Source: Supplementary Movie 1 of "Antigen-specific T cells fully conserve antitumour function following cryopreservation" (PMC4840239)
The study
The authors compare mouse tumour-reactive CD8+ T cells (cytotoxic T lymphocytes) that were frozen on day 3 of culture, stored and thawed with cells cultured continuously without freezing, testing several aspects of their function.

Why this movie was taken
It is one of four conditions (frozen or fresh T cells, with target or non-target tumour cells). File order and caption indicate the frozen-and-thawed T cells with non-target cells; no label in the frames confirms this. T cells from GFP-Lifeact x OT-I mice (green; Lifeact labels F-actin) were mixed 1:1 with EL-4 lymphoma cells dyed with CMTMR (shown magenta) in a 3D collagen gel. The EL-4 cells were not loaded with SIINFEKL, the peptide OT-I T cells recognise. Single panel: maximum intensity projection of a confocal stack (about 65 µm deep, 1.6 µm steps) in a 3D bounding box, so overlapping colours need not mean contact. One frame every 20 s for about 60 min; printed clock h:min:s. Scale bar 50 µm.

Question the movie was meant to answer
How do the T cells behave over the hour, in movement, shape and relation to the tumour cells?

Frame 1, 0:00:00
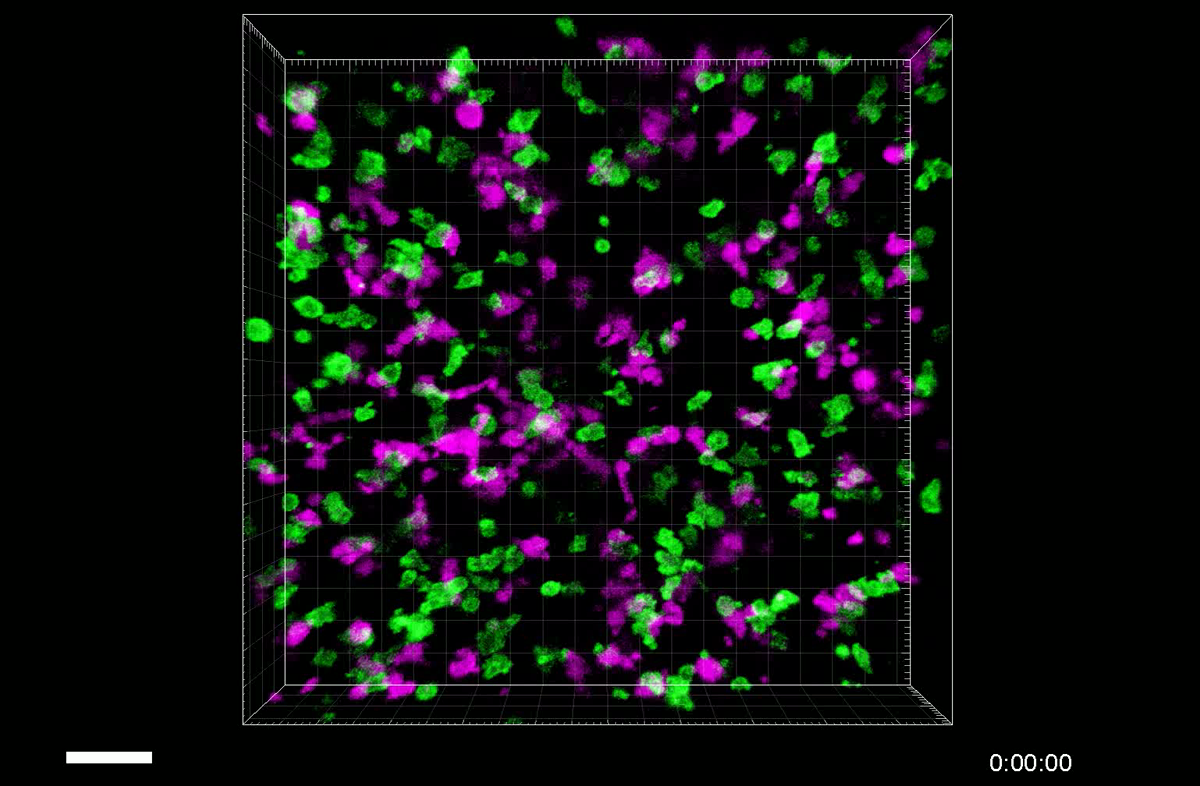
Activated OT-I cytotoxic T cells share a collagen gel with EL-4 lymphoma cells that should give them nothing to recognise. Each T cell carries a receptor for SIINFEKL held in the MHC molecule H-2Kb. EL-4 cells make H-2Kb, but here they were not loaded with the peptide. In other 3D collagen studies, T cells crawl in an amoeboid way: actin polymerisation pushes out the front, myosin contraction pulls in the rear, and the cell squeezes between fibres with little need for integrin adhesion. Recognition of antigen normally raises calcium, halts the cell and builds a synapse. Without it, T cells should touch, probe and leave, so this condition tests whether the presumed freeze-thawed cells keep that basal searching behaviour.

At the start, the two populations are already intermingled through the gel, singly and in small clusters. Lifeact shows many T cells with elongated or lobed, irregular outlines, which suggests a polarised, active actin cortex; others are round, perhaps resting, between steps or less fit after thawing. Many EL-4 cells are clumped, and some are drawn out into strands, so they may be deforming or moving too. T cells overlie many of them, but depth projection prevents calling these contacts, and one frame cannot show motility.

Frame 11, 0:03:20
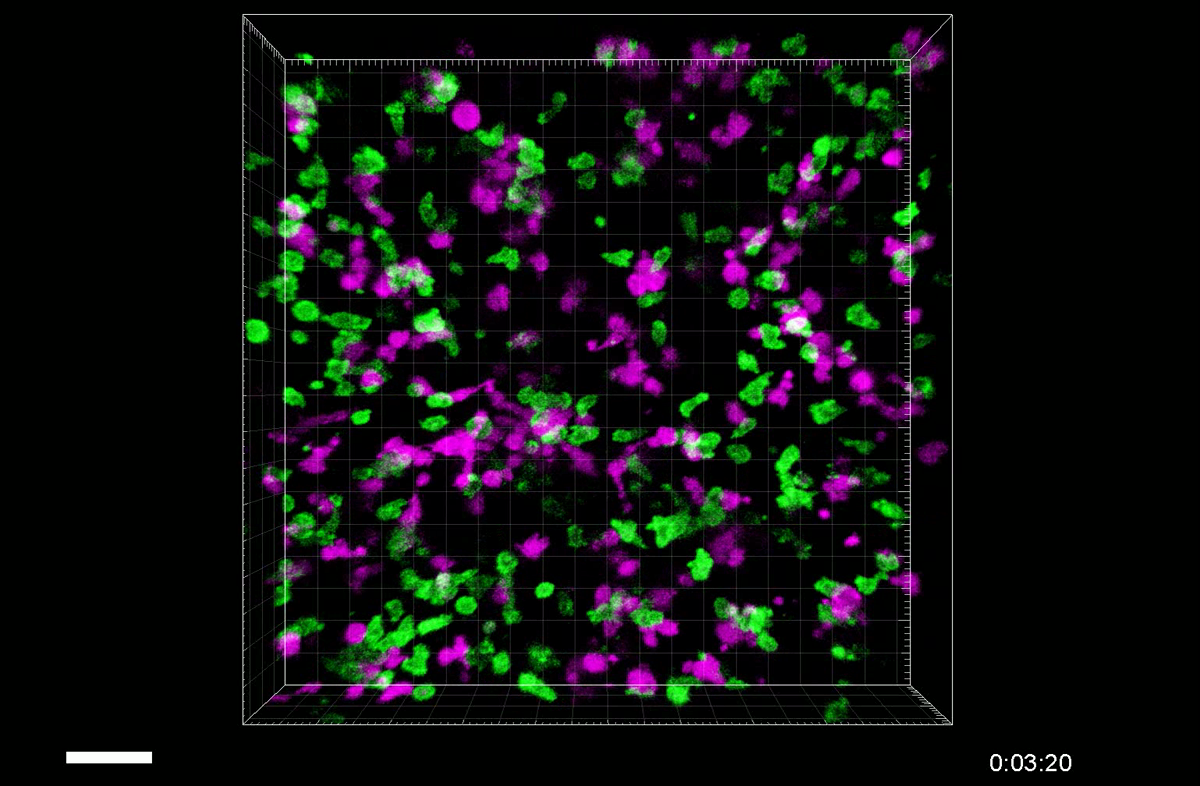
The T cells are crawling actively through the collagen, while most EL-4 cells hold their places. In little over three minutes many T cells have shifted by a body length or more, in different directions, past landmarks such as the central strands of EL-4 cells, so this is individual migration, not gel drift. A packed T-cell group near the lower edge loosens into several elongated cells, and another T cell briefly draws out a narrow process, consistent with actin-driven protrusion and myosin contraction deforming the cell to pass between fibres. Lifeact reports the F-actin shape, not the forces.

T cells that overlay an EL-4 cluster above the centre now lie beside it, as expected for contacts without antigen, though they may only have passed at another depth. Others still overlap the central EL-4 cluster. A few round T cells barely move, perhaps less fit or pausing. Some EL-4 cells change shape, including a strand that shortens, so they are not inert.

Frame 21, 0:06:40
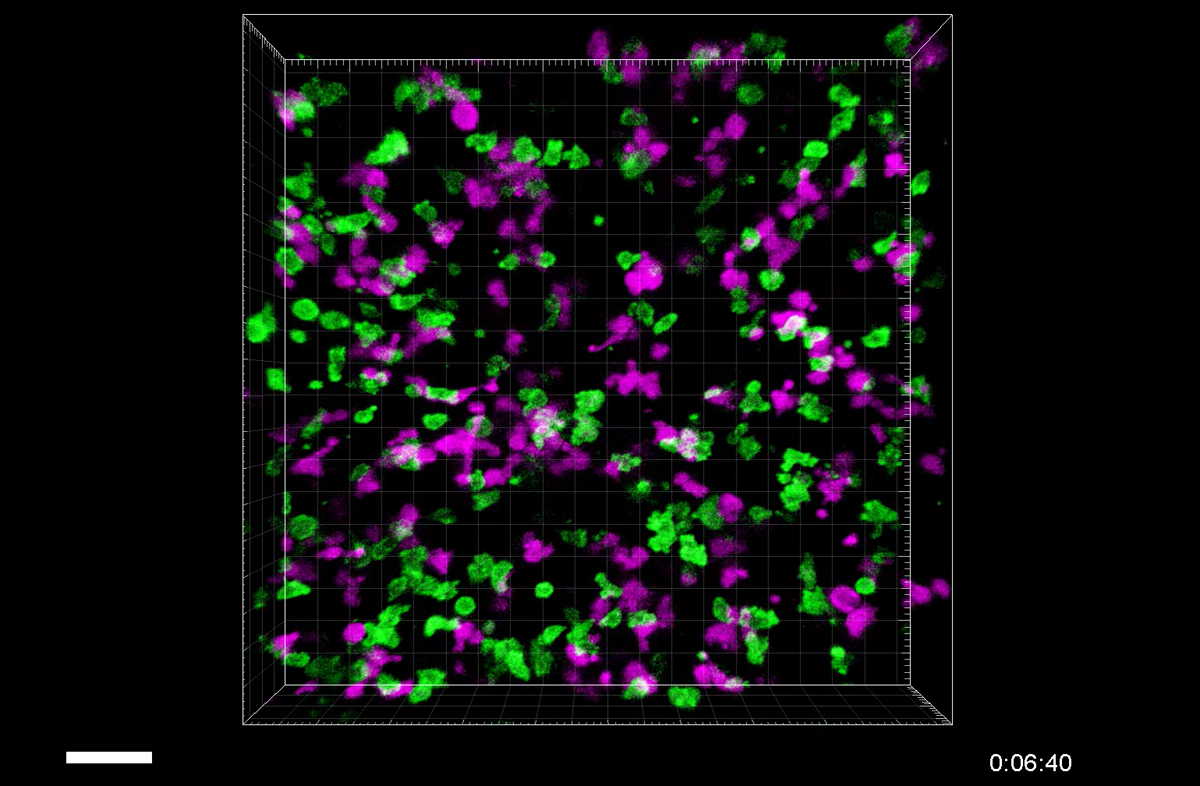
The T cells are still crawling and probing, leaving some EL-4 cells while lingering at others. Just above the central EL-4 cluster, a T cell that overlay a small EL-4 cell stretches into a narrow form and travels about 25 µm, while that EL-4 cell stays behind. At the upper cluster, T cells along its flank have mostly moved off, several now lying in a row beside it. Such departures fit encounters with no antigen stop signal, assuming contact occurred at the same depth.

Motility is uneven. Below the central cluster, one T cell turns from elongated to multi-lobed with little net travel, so its actin cortex is active without productive crawling, perhaps repolarising or jammed among fibres and neighbours. Several small round T cells hold both shape and place, making a brief pause less likely, though viability is unmeasured.

T cells persist around the central EL-4 cluster, but lingering alone does not show recognition; crowding or adhesion could explain it. EL-4 cells remain mostly stationary while reshaping.

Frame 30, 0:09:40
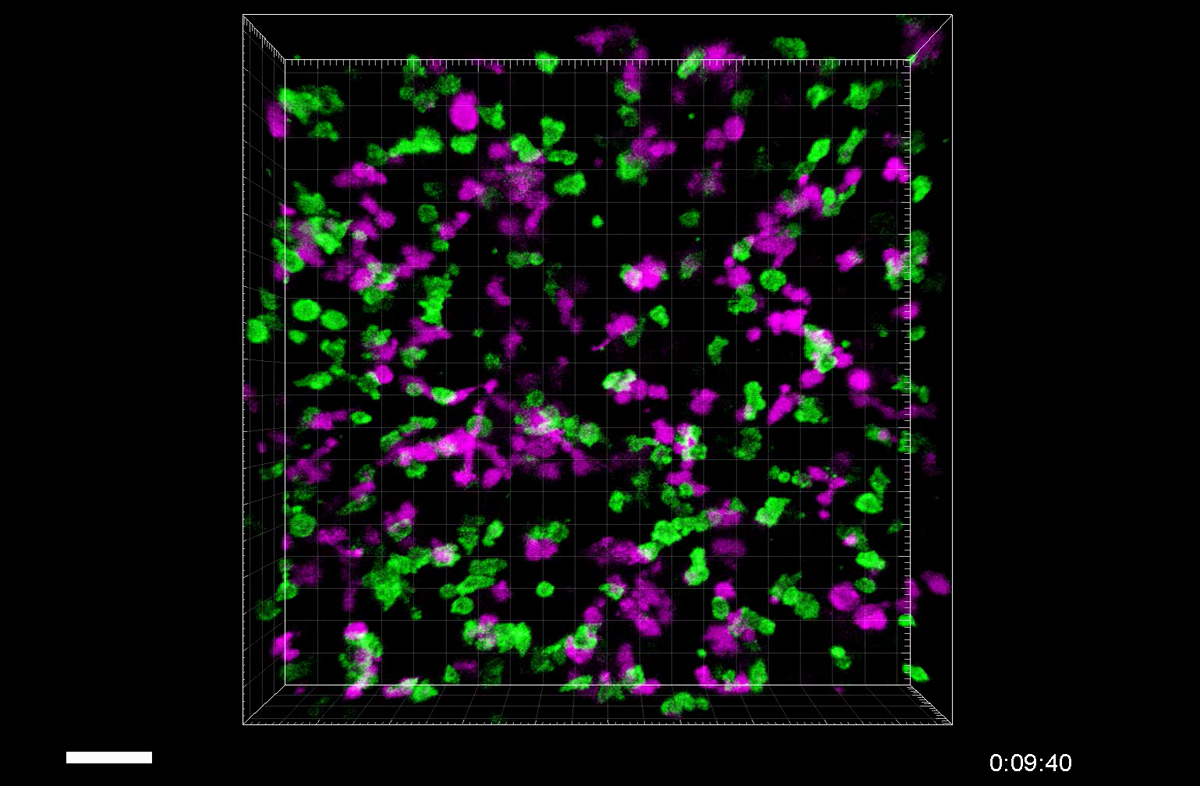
The T cells still alternate quick crawls with stays beside EL-4 cells. One at the flank of the central EL-4 cluster appears to stretch away from its neighbour and travel roughly 10–20 µm in about a minute, reaching a small EL-4 group just above. It then slows sharply and overlaps that group's edge to the end of the interval. An actin-rich front probably pulled it across, then spread or stalled on arrival. A stay of under two minutes fits antigen-independent probing, adhesion or obstruction as well as recognition.

Release continues too: in the cluster to the right of centre, one EL-4 cell loses its overlying T cell while T-cell signal gathers over a neighbour. The multi-lobed T-cell group below centre separates into more elongated cells, favouring repolarisation or temporary crowding over lasting immobility.

Several rounded T cells still hold position, so the motile and stationary subsets persist. EL-4 cells remain mostly in place while changing shape.

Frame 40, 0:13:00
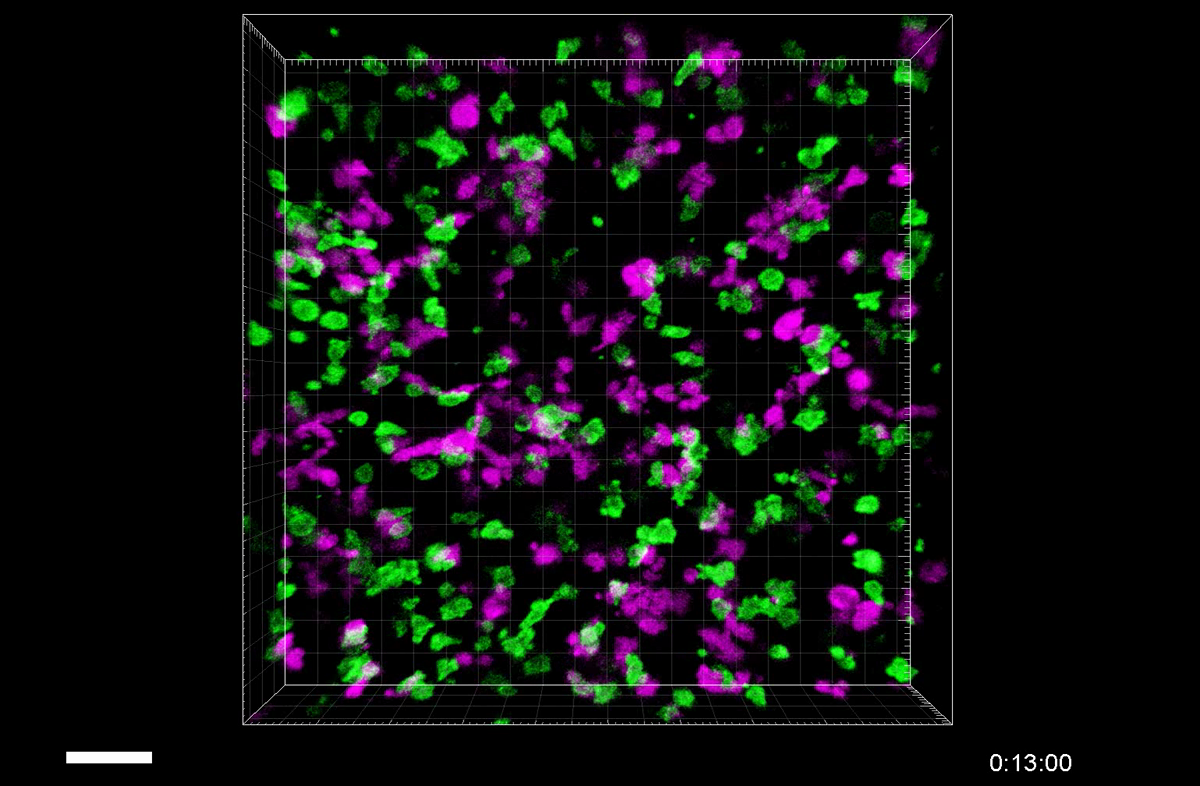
T cells are still switching between brief stays and crawling, and this interval shows how short some stays are. The T cell that reached the small EL-4 group above the central cluster rounds up, slides over it, and has mostly left by about 0:12:20, so it lingered for only a few minutes. Below the central cluster, T-cell signal also clears from an EL-4 cell, which remains in place. Both departures weaken stable recognition as the reason for stopping there, though depth projection still hides true contact.

Near the lower edge, a T cell beside an EL-4 cell becomes a long, narrow form spanning roughly 40–50 µm. Its front probably advanced through a gap before myosin retracted the rear, although two cells moving in line could look the same.

Elsewhere, T cells stay with the central cluster and spread along the EL-4 column to its right, perhaps through adhesion or crowding. Several round T cells remain immobile. EL-4 cells keep reshaping, with no obvious widespread loss.

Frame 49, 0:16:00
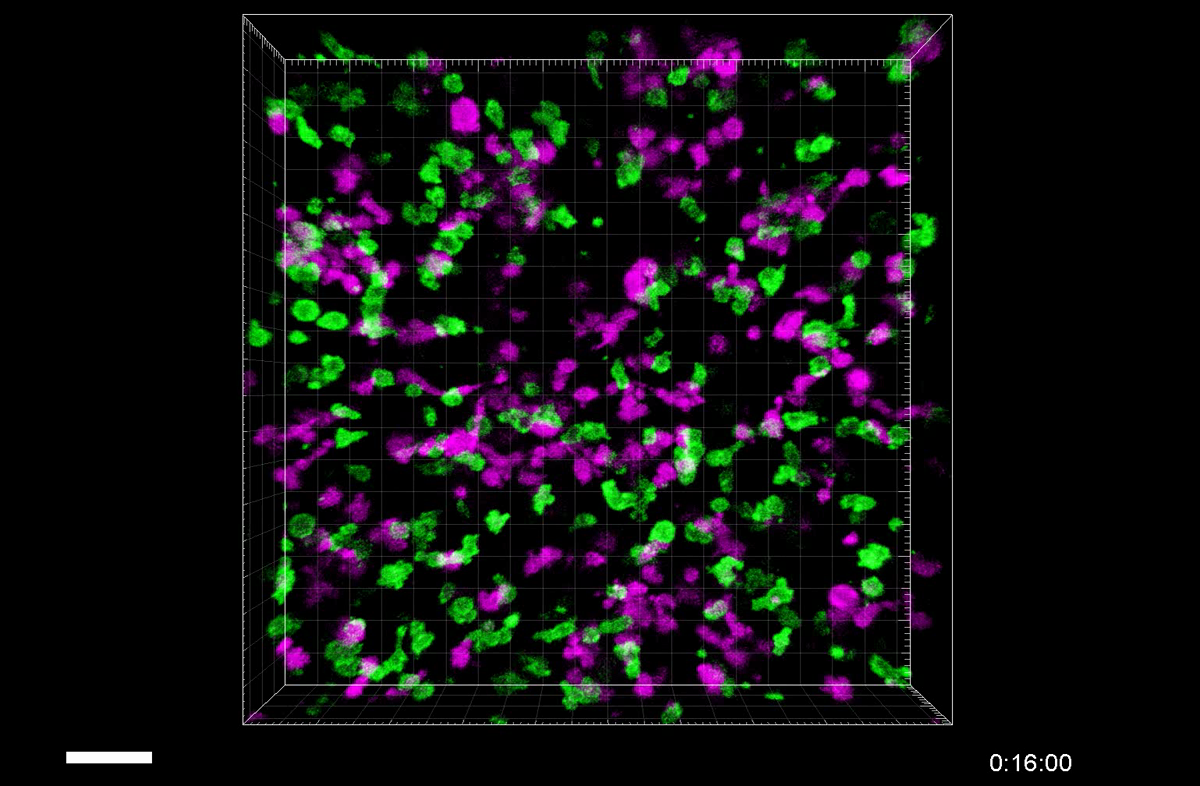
The T cells keep crawling and probing, and some pass along an EL-4 cell instead of settling on it. Below and left of the central cluster, T-cell signal shifts from one flank of an EL-4 cell, across it, to the far flank, where a T cell extends away by 0:16:00 while the EL-4 cell stays. One cell sliding past without an antigen stop signal would look like this, but so would one T cell replacing another.

The 40–50 µm form near the lower edge breaks into separate shorter bodies by about 0:14:00, so two or more cells moving in line now seems likelier than one stretched cell. A similar chain to its left lengthens, then gives way to a compact, lobed cell, consistent with T cells briefly sharing a path through the collagen.

T cells reshape but remain at the central cluster and the column beside it. The oval T cells at the left still do not move. Toward the lower right, one EL-4 cell shifts roughly a cell radius, and the CMTMR signal of another falls by about 40% while its neighbour brightens slightly, without obvious T-cell coverage. Slow crawling, reshaping or a change of depth explains this more easily than death, which nothing here reports.

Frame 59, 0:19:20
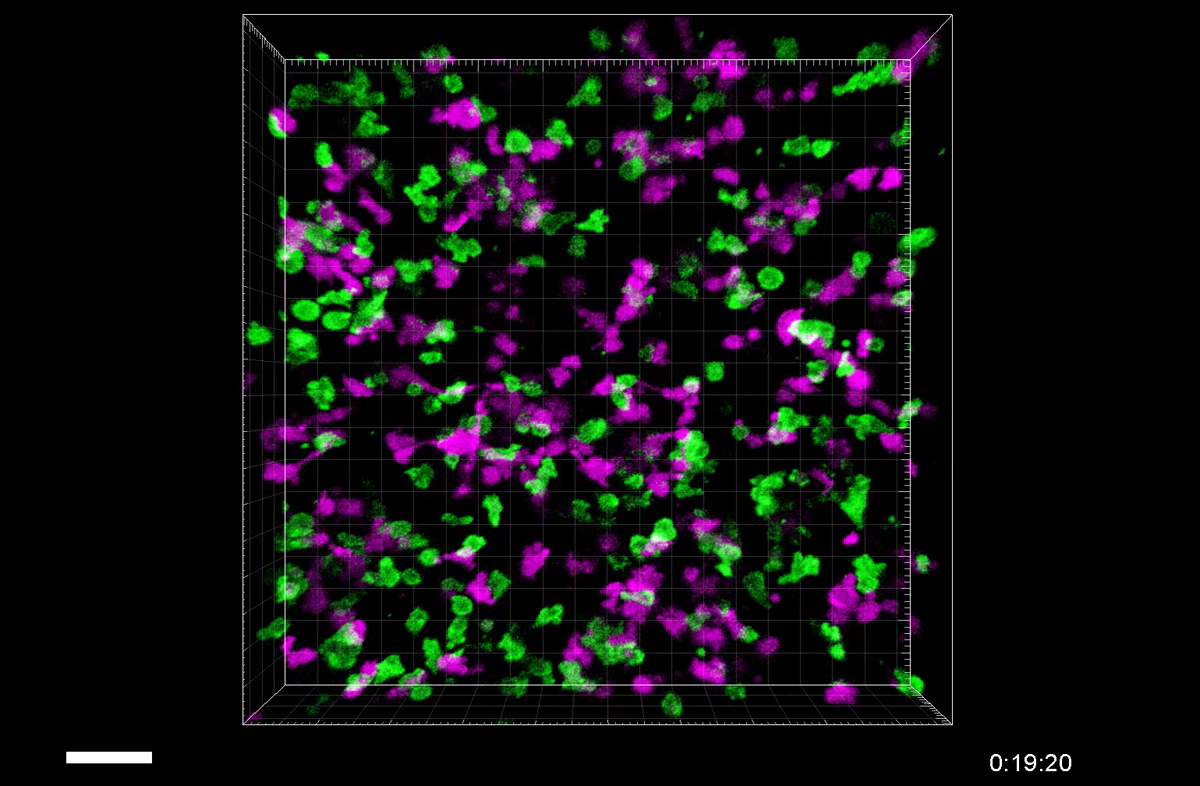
The T cells keep migrating and probing, with some lingering longer at individual EL-4 cells. Right of centre, a rounded T cell stretches toward a bright EL-4 cell, overlaps it by about 0:17:40 and is still there, elongated, at 0:19:20. Another T cell appears to pass this pair and travel about 30 µm to an EL-4 cell just below. Actin-driven spreading over a surface could explain the lingering without antigen, and overlap in projection is not proof of a synapse.

Below the central cluster, a T cell stays over the same EL-4 cell throughout, so not all associations are brief. At the right edge, several T cells line up end to end around 0:17:40, then separate, again suggesting a shared path through collagen.

Near the upper left, a large EL-4 cell stays round until about 0:18:40, then broadens into a lobed form; deformation, crawling or early division could explain this. Two oval T cells at the left remain nearly stationary.

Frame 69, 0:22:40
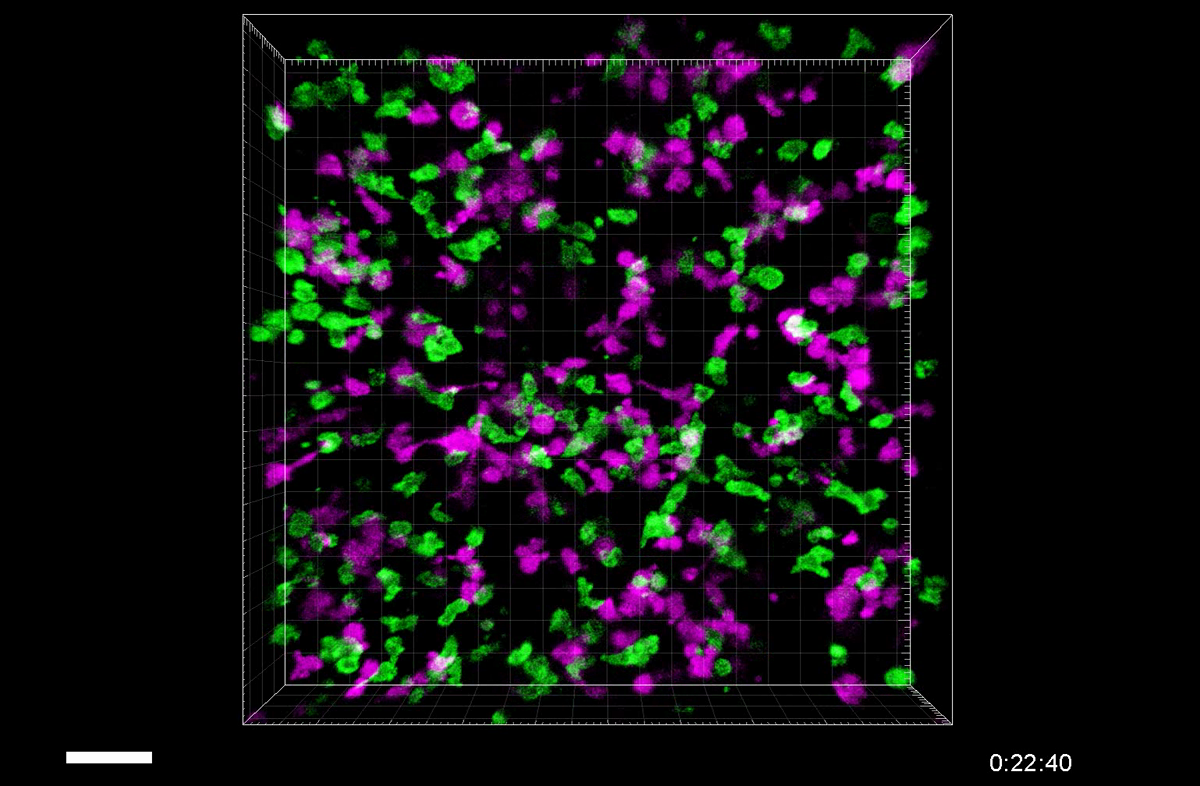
T cells are now gathering at the central EL-4 cluster while continuing to leave other EL-4 cells. Between about 0:19:60 and 0:21:40, Lifeact-bright bodies multiply over the cluster, several curved around EL-4 cells. They remain irregular and keep shifting through 0:22:40, so this looks more like crowded crawling than collective arrest. Shared paths, adhesion or a local chemoattractant could draw T cells together without antigen, and cells from other depths may add to the apparent crowd.

Right of centre, two associations diverge. The elongated T-cell profile over the bright EL-4 cell resolves by about 0:21:40 into a compact body on the EL-4 cell and another that draws away beside it, so it was probably two T cells; the compact one remains after about five minutes. The T cell that had passed them crawls down the flank of a round EL-4 cell just below, overlapping it most at about 0:20:40, and is nearly clear by 0:22:40. A glide of about three minutes fits surface probing without a stop signal. Neither outcome shows whether a synapse formed.

The large upper-left EL-4 cell appears round again, with another irregular body beside it; two overlapping cells separating, deformation or division could explain this.

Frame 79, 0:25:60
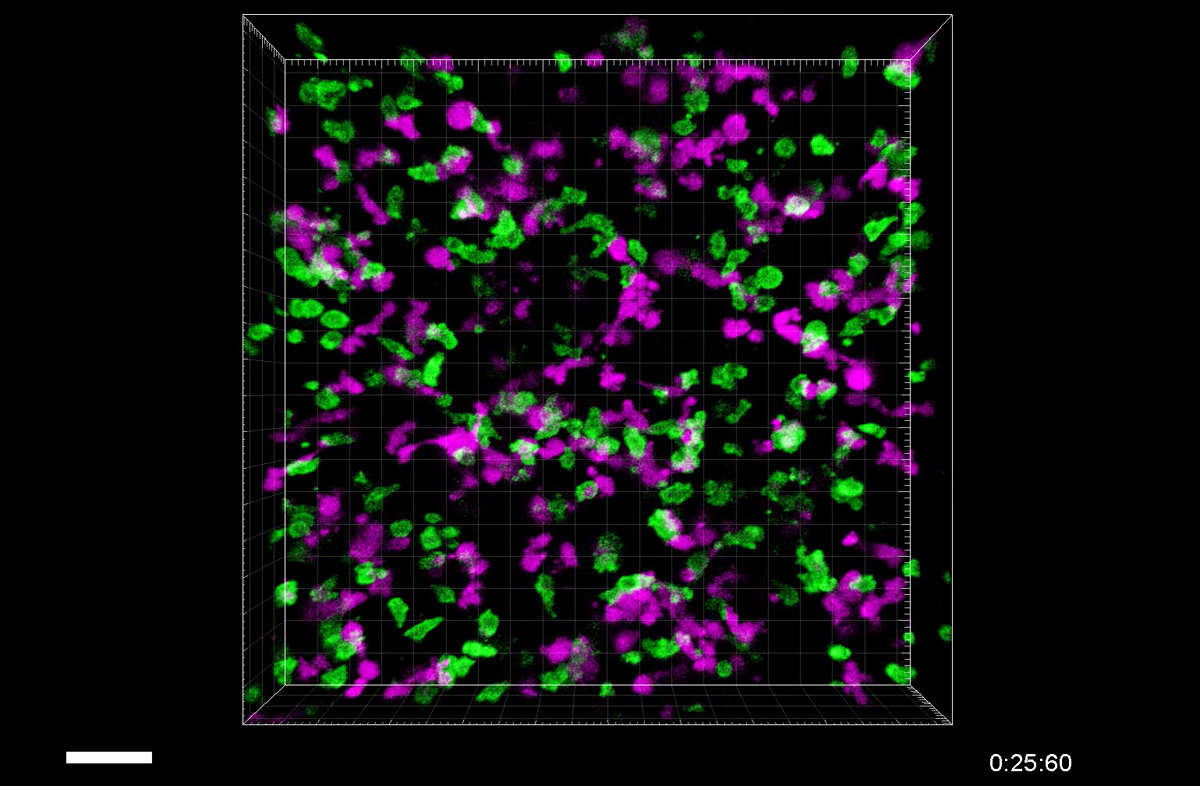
The long-lingering T cell right of centre is now sliding off its bright EL-4 cell, so a stay of more than five minutes did not become permanent arrest. Starting around 0:23:20, it stretches along the tumour cell, then shifts about 10–15 µm toward the EL-4 cell just below, leaving the first one curved and largely uncovered by 0:25:60. Actin-driven crawling along neighbouring surfaces would explain this without antigen, though a brief synapse cannot be excluded.

Other T cells settle. Below the central cluster, an elongated T cell shortens by about 0:23:40 and stays compact over an EL-4 cell, while T cells remain crowded over the cluster and its right-hand column. Local adhesion or confinement could hold them there.

Near the right edge, the round EL-4 cell that a T cell had slid across is left uncovered and still round. It has kept this place and shape since the start; it looked lobed for a few minutes because another EL-4 cell overlapped it, and that neighbour separates by about 0:24:40. The T-cell visit therefore produced no visible change, and so long a rounding makes ordinary mitosis unlikely; a non-motile or unfit cell is likelier. Retained CMTMR alone does not show that it is alive. A round T cell right of centre still barely moves.

